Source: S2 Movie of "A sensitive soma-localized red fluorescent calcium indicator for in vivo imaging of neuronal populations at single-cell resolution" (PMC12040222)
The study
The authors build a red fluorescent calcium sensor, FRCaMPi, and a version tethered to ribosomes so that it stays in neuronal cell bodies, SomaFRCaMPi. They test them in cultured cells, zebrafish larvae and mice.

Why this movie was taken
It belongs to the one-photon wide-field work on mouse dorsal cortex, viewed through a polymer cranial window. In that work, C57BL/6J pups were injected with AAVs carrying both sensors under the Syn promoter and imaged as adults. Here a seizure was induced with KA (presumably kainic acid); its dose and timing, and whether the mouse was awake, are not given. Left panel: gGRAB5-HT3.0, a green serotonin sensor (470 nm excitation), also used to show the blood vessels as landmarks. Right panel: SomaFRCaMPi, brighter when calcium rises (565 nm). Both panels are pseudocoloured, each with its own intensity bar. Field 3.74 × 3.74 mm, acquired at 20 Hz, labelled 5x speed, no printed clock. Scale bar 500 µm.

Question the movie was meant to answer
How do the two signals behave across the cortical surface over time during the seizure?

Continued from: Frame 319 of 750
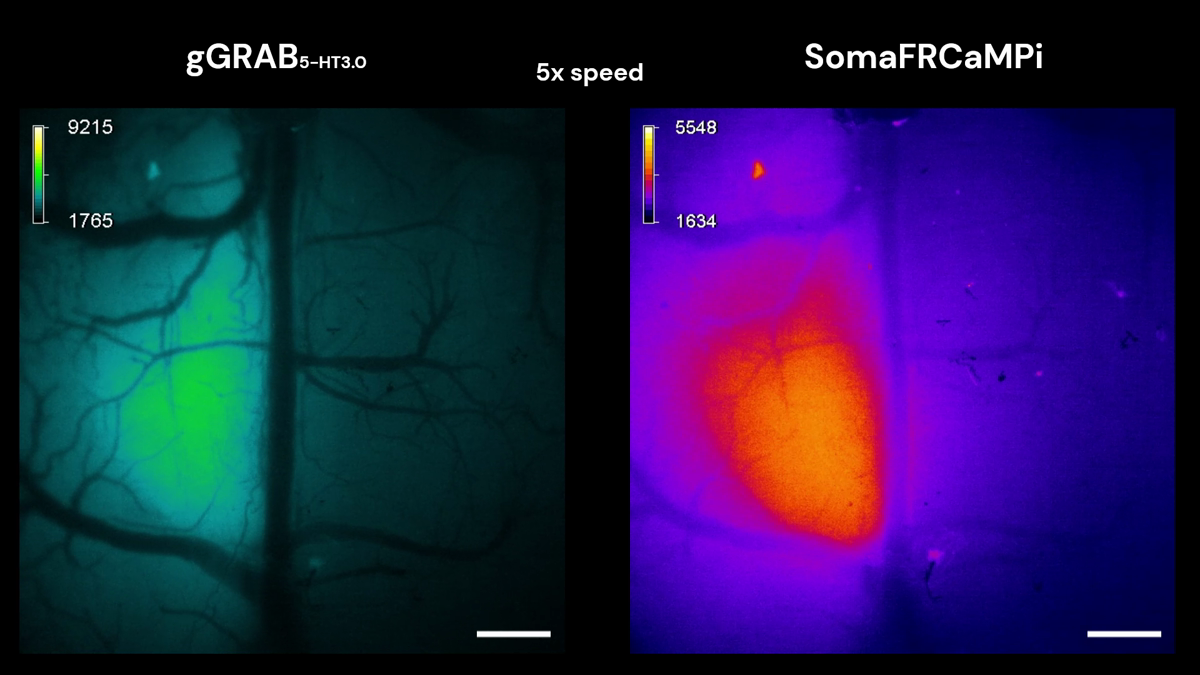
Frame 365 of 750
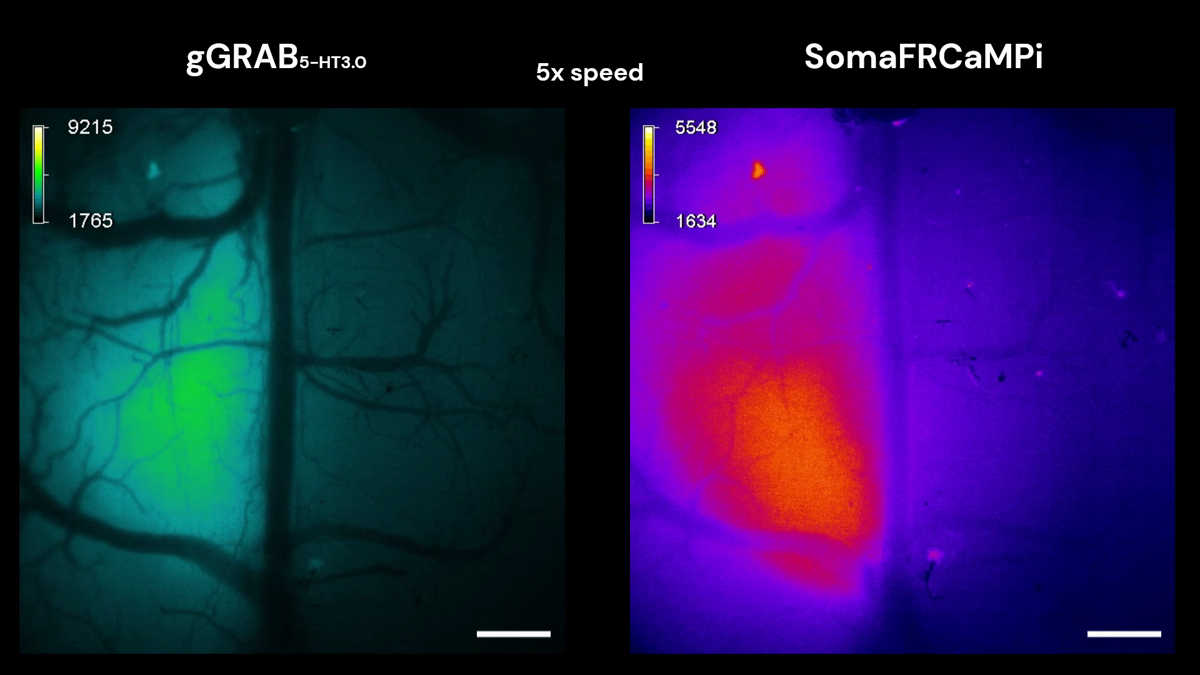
Neurons beyond the next large vein are now being recruited, so the wave has passed beneath that surface vessel, as expected if it travels through the grey matter. SomaFRCaMPi appears on the far side by about frame 343 and expands to 365, about 0.25 mm in all, or 1.3 to 2 mm per minute on the assumed timing. This is slower than before, though the vein hides part of the front. The front also keeps advancing laterally. Behind, the rear of the strong signal retreats past the transverse vessel and the centre dims, so recovery still follows the order of recruitment.

Meanwhile the lateral patch and the cortex beyond the first large vein discharge together repeatedly, at frames 321, 327, 347, 355 and 363 to 365. These synchronous bouts continue outside the wave, while the recently recovered medial strip shows little matching rise, which would fit post-depolarization silencing.

gGRAB5-HT3.0 expands strongly along the wave's lateral edge and fades in the centre. Beyond the newly crossed vein it also starts to rise, weakly, about 20 frames behind calcium, so serotonin release probably follows the wave there as well. No rise accompanies the bouts.

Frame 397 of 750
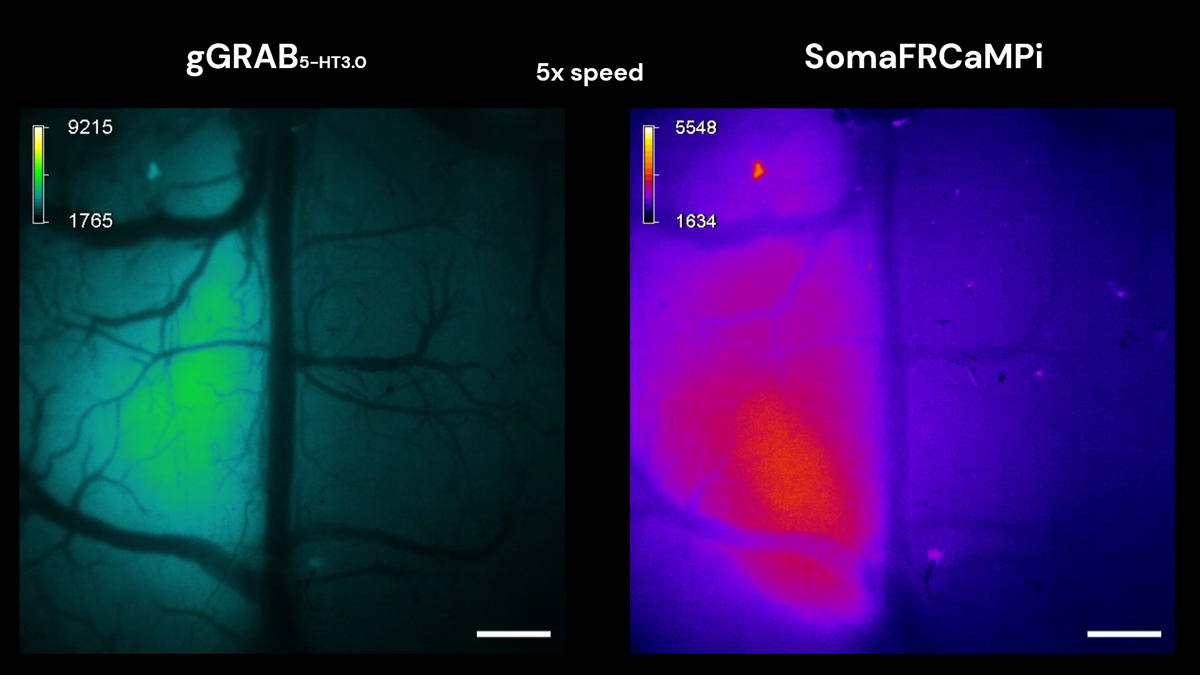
Neurons behind the front are now recovering across most of the territory, while recruitment continues beyond the second large vein and at the lateral edge. Past the vein the SomaFRCaMPi front advances about 0.24 mm, or roughly 2 to 2.5 mm per minute on the assumed timing. Its peak is weaker than earlier, but resting signal is also low there, so lower expression or illumination could explain much of that.

Behind, the strong signal's rear edge retreats and its core dims. Half-recovery still reaches each point in the order it was recruited, near the core now and nearer the first vein before, so pumps are probably restoring gradients on a similar schedule everywhere. The lateral patch holds raised calcium from about frame 363 to 395 instead of resetting at once, then drops by 397; its circuits can evidently sustain a discharge for several seconds.

gGRAB5-HT3.0 keeps advancing in the wave's wake, clearly rising past the second vein and at the lateral margin, about 20 frames behind calcium. In the centre it fades only slowly, so the serotonin signal outlasts the calcium peak.

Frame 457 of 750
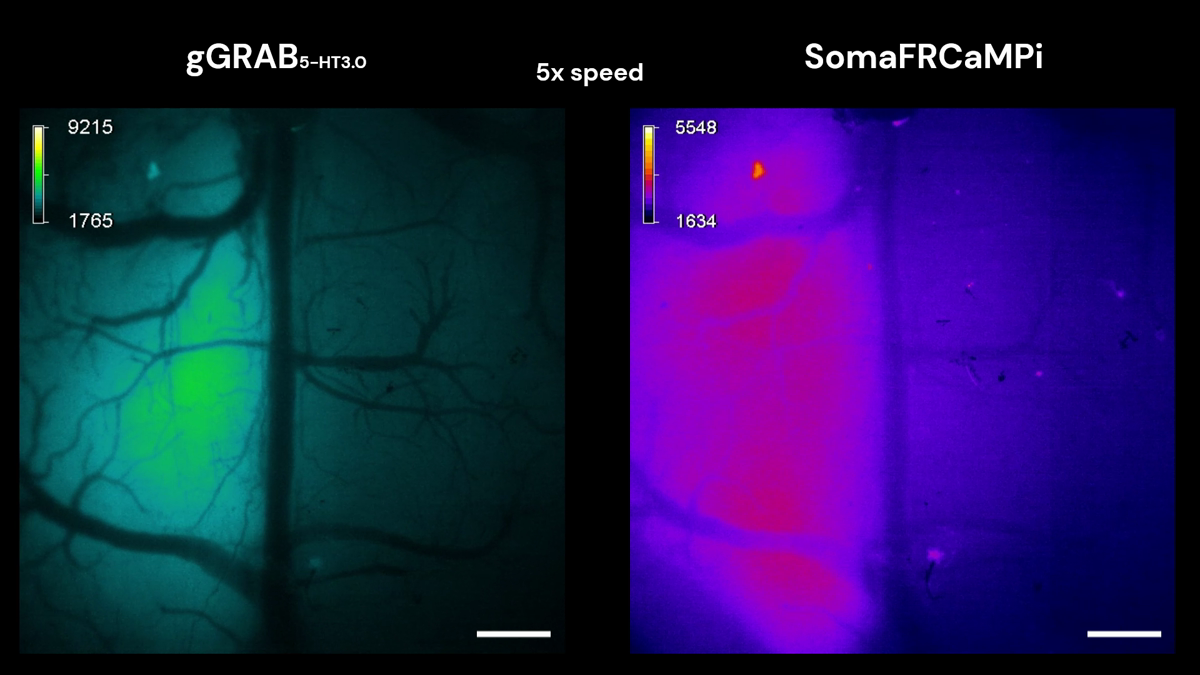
Neurons in the wave's core have largely recovered, leaving only a modest SomaFRCaMPi maximum beside the second large vein. The core dims steadily from frame 397, last-recruited tissue latest, so the rear-to-front order holds. Membrane pumps and calcium extrusion are probably restoring gradients, though post-depolarization silencing would also lower calcium.

Beyond that vein the front crosses the last of the medial strip and reaches the edge of the field by about frame 421, then continues obliquely toward the lateral corner. The wave is therefore leaving the view, and this does not show that it is dying out.

The lateral patch and the cortex beyond the first large vein keep discharging together, in small bouts only a few frames apart, one of them at frame 457. Local circuits there can evidently still fire synchronously, consistent with continuing epileptiform activity.

gGRAB5-HT3.0 rises beyond the second vein too, reaching the field edge about 20 frames after calcium and extending into the lateral corner. In the centre it stays high where calcium has fallen, fading only slightly. Slow serotonin clearance, slow sensor unbinding or persistent haemodynamic change could explain this.

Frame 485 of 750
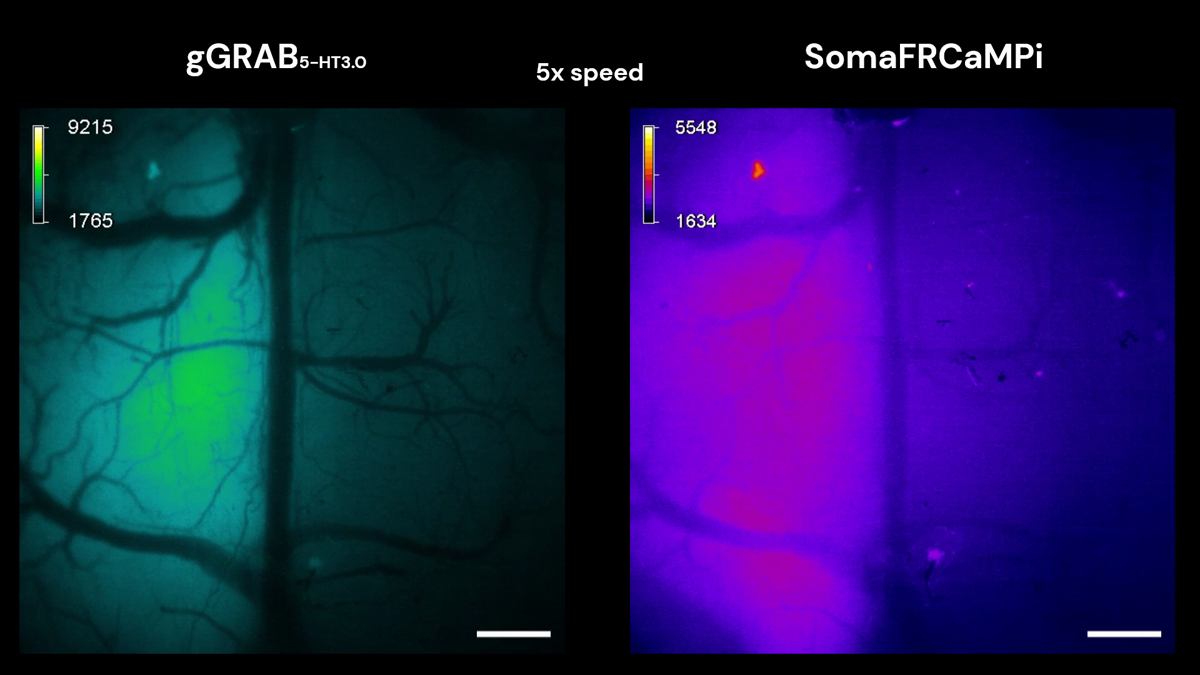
Neurons last recruited by the wave within the medial strip are now recovering, while circuits around the lateral patch keep discharging. SomaFRCaMPi falls on both sides of the second large vein, but a narrow band of rising signal still moves toward the lateral corner beyond it, so the wave is passing out of view and has not simply faded. Pumps and calcium extrusion are probably completing recovery behind it.

Around the branching vein and beyond the first large vein, calcium swings up and down every few frames, with peaks near 457, 467, 475 and 481 and a drop by 485. On the assumed timing the bouts are about one to three seconds apart. These rapid, shared swings fit recurrent epileptiform discharges better than another slow wave. Medial cortex around the transverse vessel follows them only weakly, so it may be regaining excitability, although scattered light or input from neighbouring axons could contribute.

gGRAB5-HT3.0 does not follow these bouts. It still rises at the lateral corner behind the calcium band, and elsewhere stays high with only slight fading, so the serotonin signal outlasts the calcium wave.

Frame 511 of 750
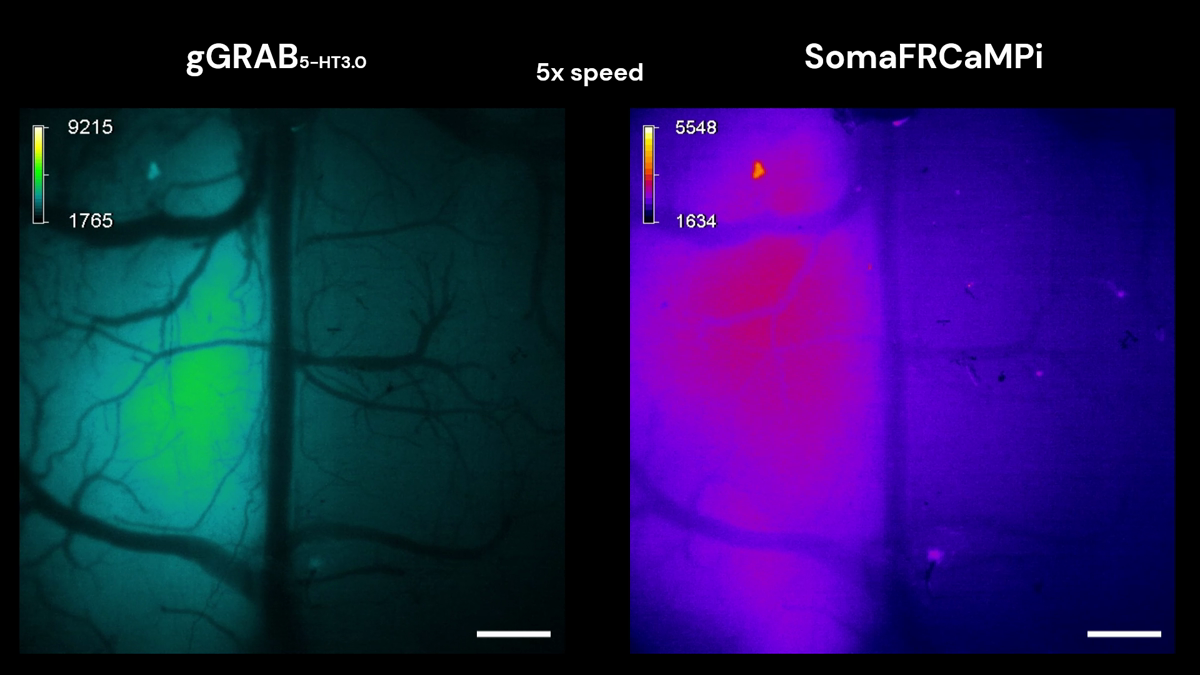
Neurons around the lateral patch are now discharging in repeated synchronous bouts, while tissue at the wave's far end keeps recovering. SomaFRCaMPi peaks near frames 487, 493, 497, 505 and 511, each time strongest between the first large vein and the branching vein and rising together beyond the large vein. On the assumed timing these peaks are about one to two seconds apart, with no front seen crossing the tissue, which fits recurrent excitation that is repeatedly cut short by inhibition or afterhyperpolarization.

The bout at 511 also lifts calcium across the branching vein toward the transverse vessel. This supports returning excitability in cortex the wave crossed, though scattered light still contributes. Around and beyond the second large vein, calcium sinks further with hardly any matching rebound, so neurons there may still be silenced, or simply lie outside the discharging network.

gGRAB5-HT3.0 stays high and almost unchanged through these swings, so its rise remains tied to the slow wave and not to individual discharges.

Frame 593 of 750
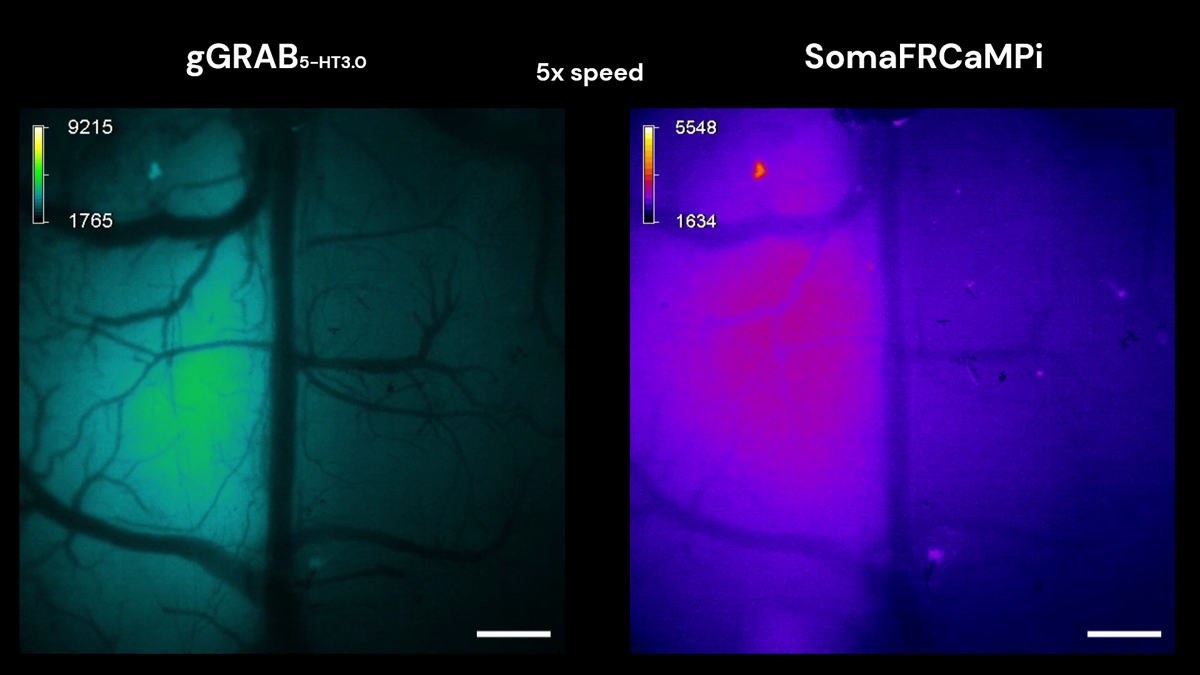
Neurons in the lateral patch and beyond the first large vein change from brief, resetting bouts to a sustained raised level. SomaFRCaMPi stays high there from about frame 515 to 585, with only small fluctuations, then falls in both regions from about 587, well down by 593. Lateral cortex of the opposite hemisphere also climbs gradually over this period. On the assumed timing the plateau lasts roughly 12 to 18 seconds. This could be a sustained, bilateral seizure discharge, but arousal or movement-related activity could look similar.

The brain shifts by about 20 to 30 µm from frame 513 and stays unsteady until near 590, so the animal was probably moving. gGRAB5-HT3.0 brightens in both hemispheres at the same time, peaking near frame 527, with a smaller rise near 570, then falls back. The change is largest over the sinus, which has no neurons, so movement or changed blood absorption probably contributes, and a widespread serotonin pulse cannot be separated from it.

Around and beyond the second large vein, calcium completes most of its recovery from the wave. gGRAB5-HT3.0 keeps the wave's footprint after the pulse, fading much more slowly than calcium.

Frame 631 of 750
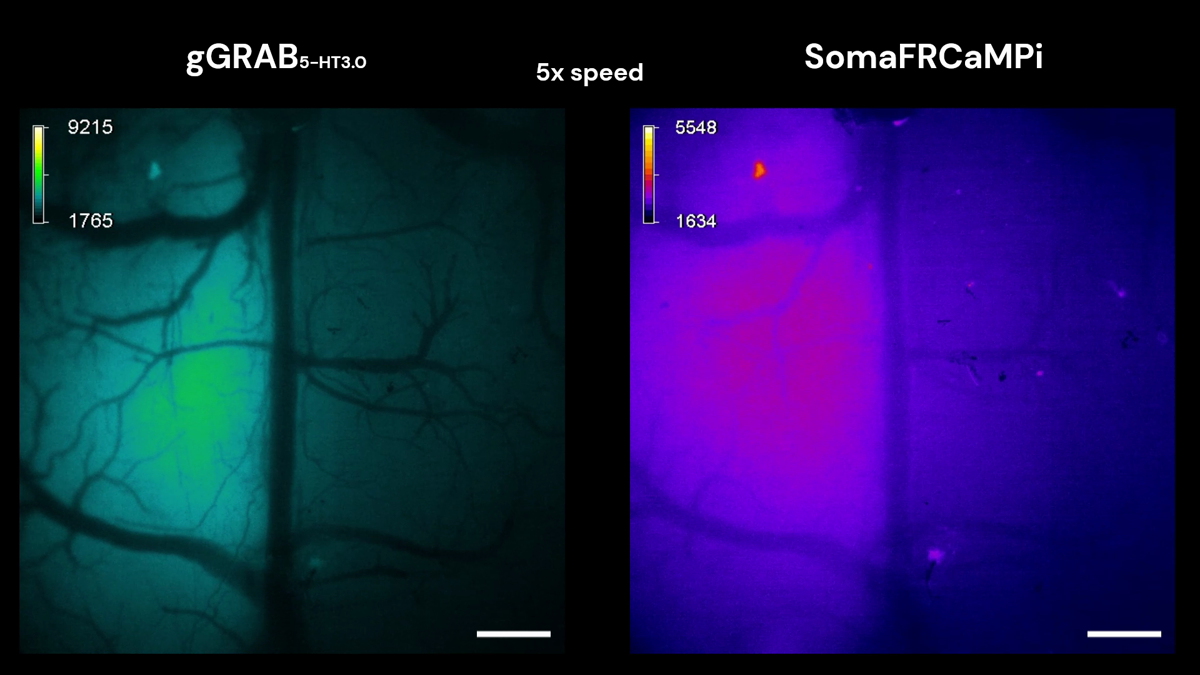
Neurons around the branching vein fall to their quietest level so far as the sustained activity ends, and then begin to stir. SomaFRCaMPi keeps falling in the lateral patch and beyond the first large vein to about frames 601 to 611, below the level at the start of the movie. Lateral cortex of the opposite hemisphere falls in parallel. From about 613 calcium climbs slowly, with a small bout near 629 that has partly faded by 631. Ending on both sides followed by such a trough would fit suppression after a seizure discharge, through stronger inhibition, afterhyperpolarization or exhausted excitation, but a calmer animal after movement could also contribute, since the brain is now steady.

Medial cortex around the transverse vessel stays moderately bright throughout, which fits a resting level set partly by strong expression. Beyond the second large vein, the last raised patch at the field edge fades almost completely, completing the calcium recovery there.

gGRAB5-HT3.0 fades slightly within the wave's footprint, with no response to the trough or the small bout, so its slow decay remains separate from network firing.

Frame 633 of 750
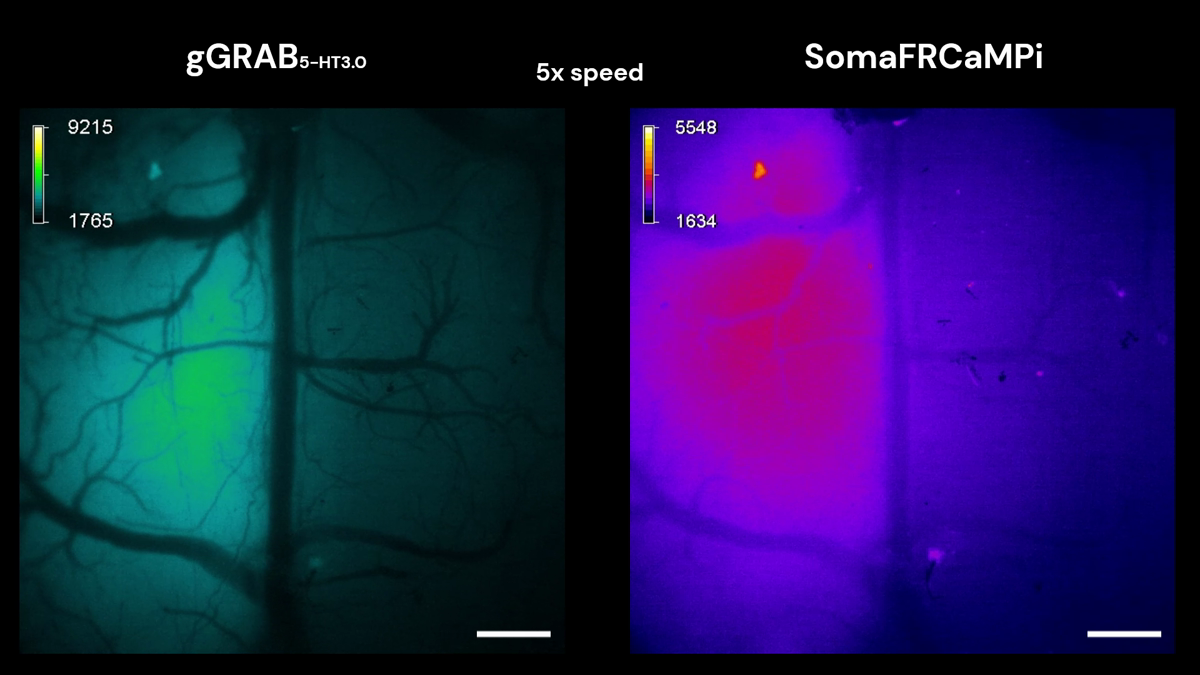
Neurons around the branching vein and beyond the first large vein have fired together again, so the lull was a pause and not the end of discharging. SomaFRCaMPi jumps in both regions by frame 632, within one frame, and stays raised at 633. More than a millimetre of cortex brightens with no front resolved. On the assumed timing this takes a fraction of a second, far too fast for spreading depolarization; fast excitatory synapses probably recruit a network that has regained excitability during the quiet period.

The rise extends past the transverse vessel into cortex the wave crossed, again suggesting returning excitability there, although scattered light contributes. Around the second large vein the response is much weaker. The opposite hemisphere brightens slightly, including away from the midline, which favours callosal or shared drive somewhat over scatter alone.

gGRAB5-HT3.0 is unchanged, so this abrupt discharge brings no detectable serotonin release over this short interval.

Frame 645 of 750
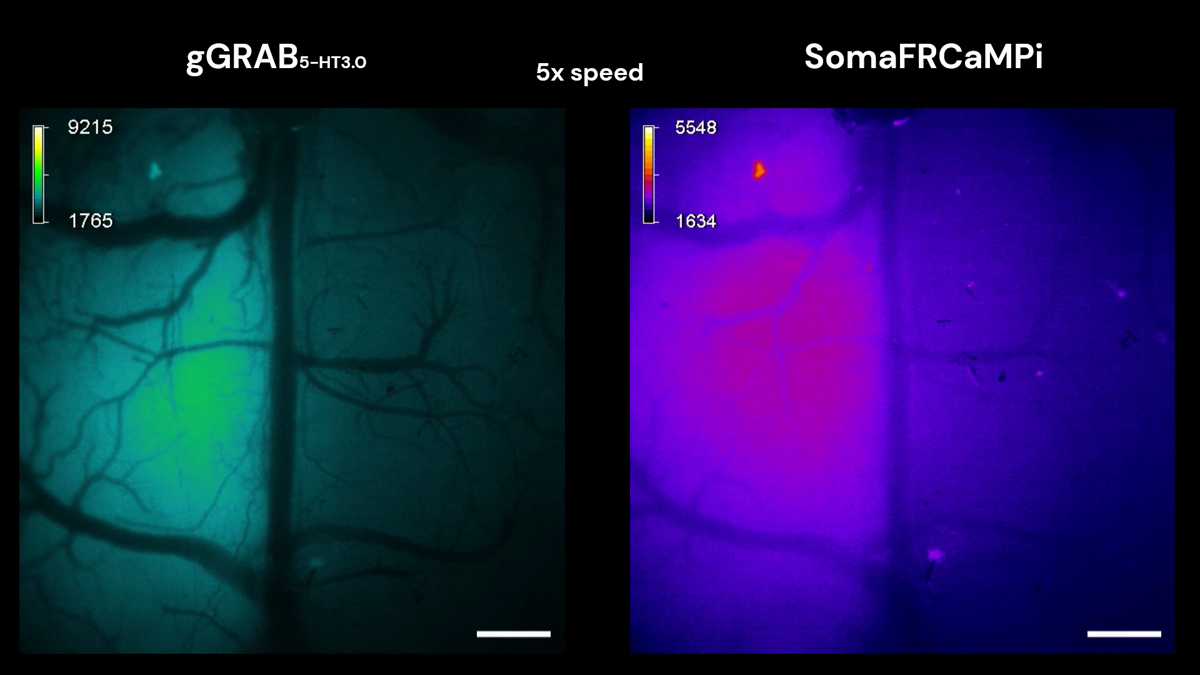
Neurons around the branching vein and beyond the first large vein stop their joint discharge almost as soon as it begins, then fire a weaker one. SomaFRCaMPi falls in both regions from frame 633 to about 637 to 639, recovers partly by 643 and drops again by 645. On the assumed timing the whole sequence takes 2 to 3 seconds. The rise took a single frame but the fall took several, as expected when a synchronous burst ends and calcium is then extruded and released by the sensor, so firing probably stopped before the signal did. Inhibition or afterhyperpolarization probably cuts each burst short, and the smaller second one suggests incomplete recovery of excitability.

Medial cortex around the transverse vessel and beyond changes less, leaving a smooth plateau, so tissue the wave crossed still takes part only weakly, if at all. gGRAB5-HT3.0 keeps the wave's footprint, with no detectable response to either discharge.

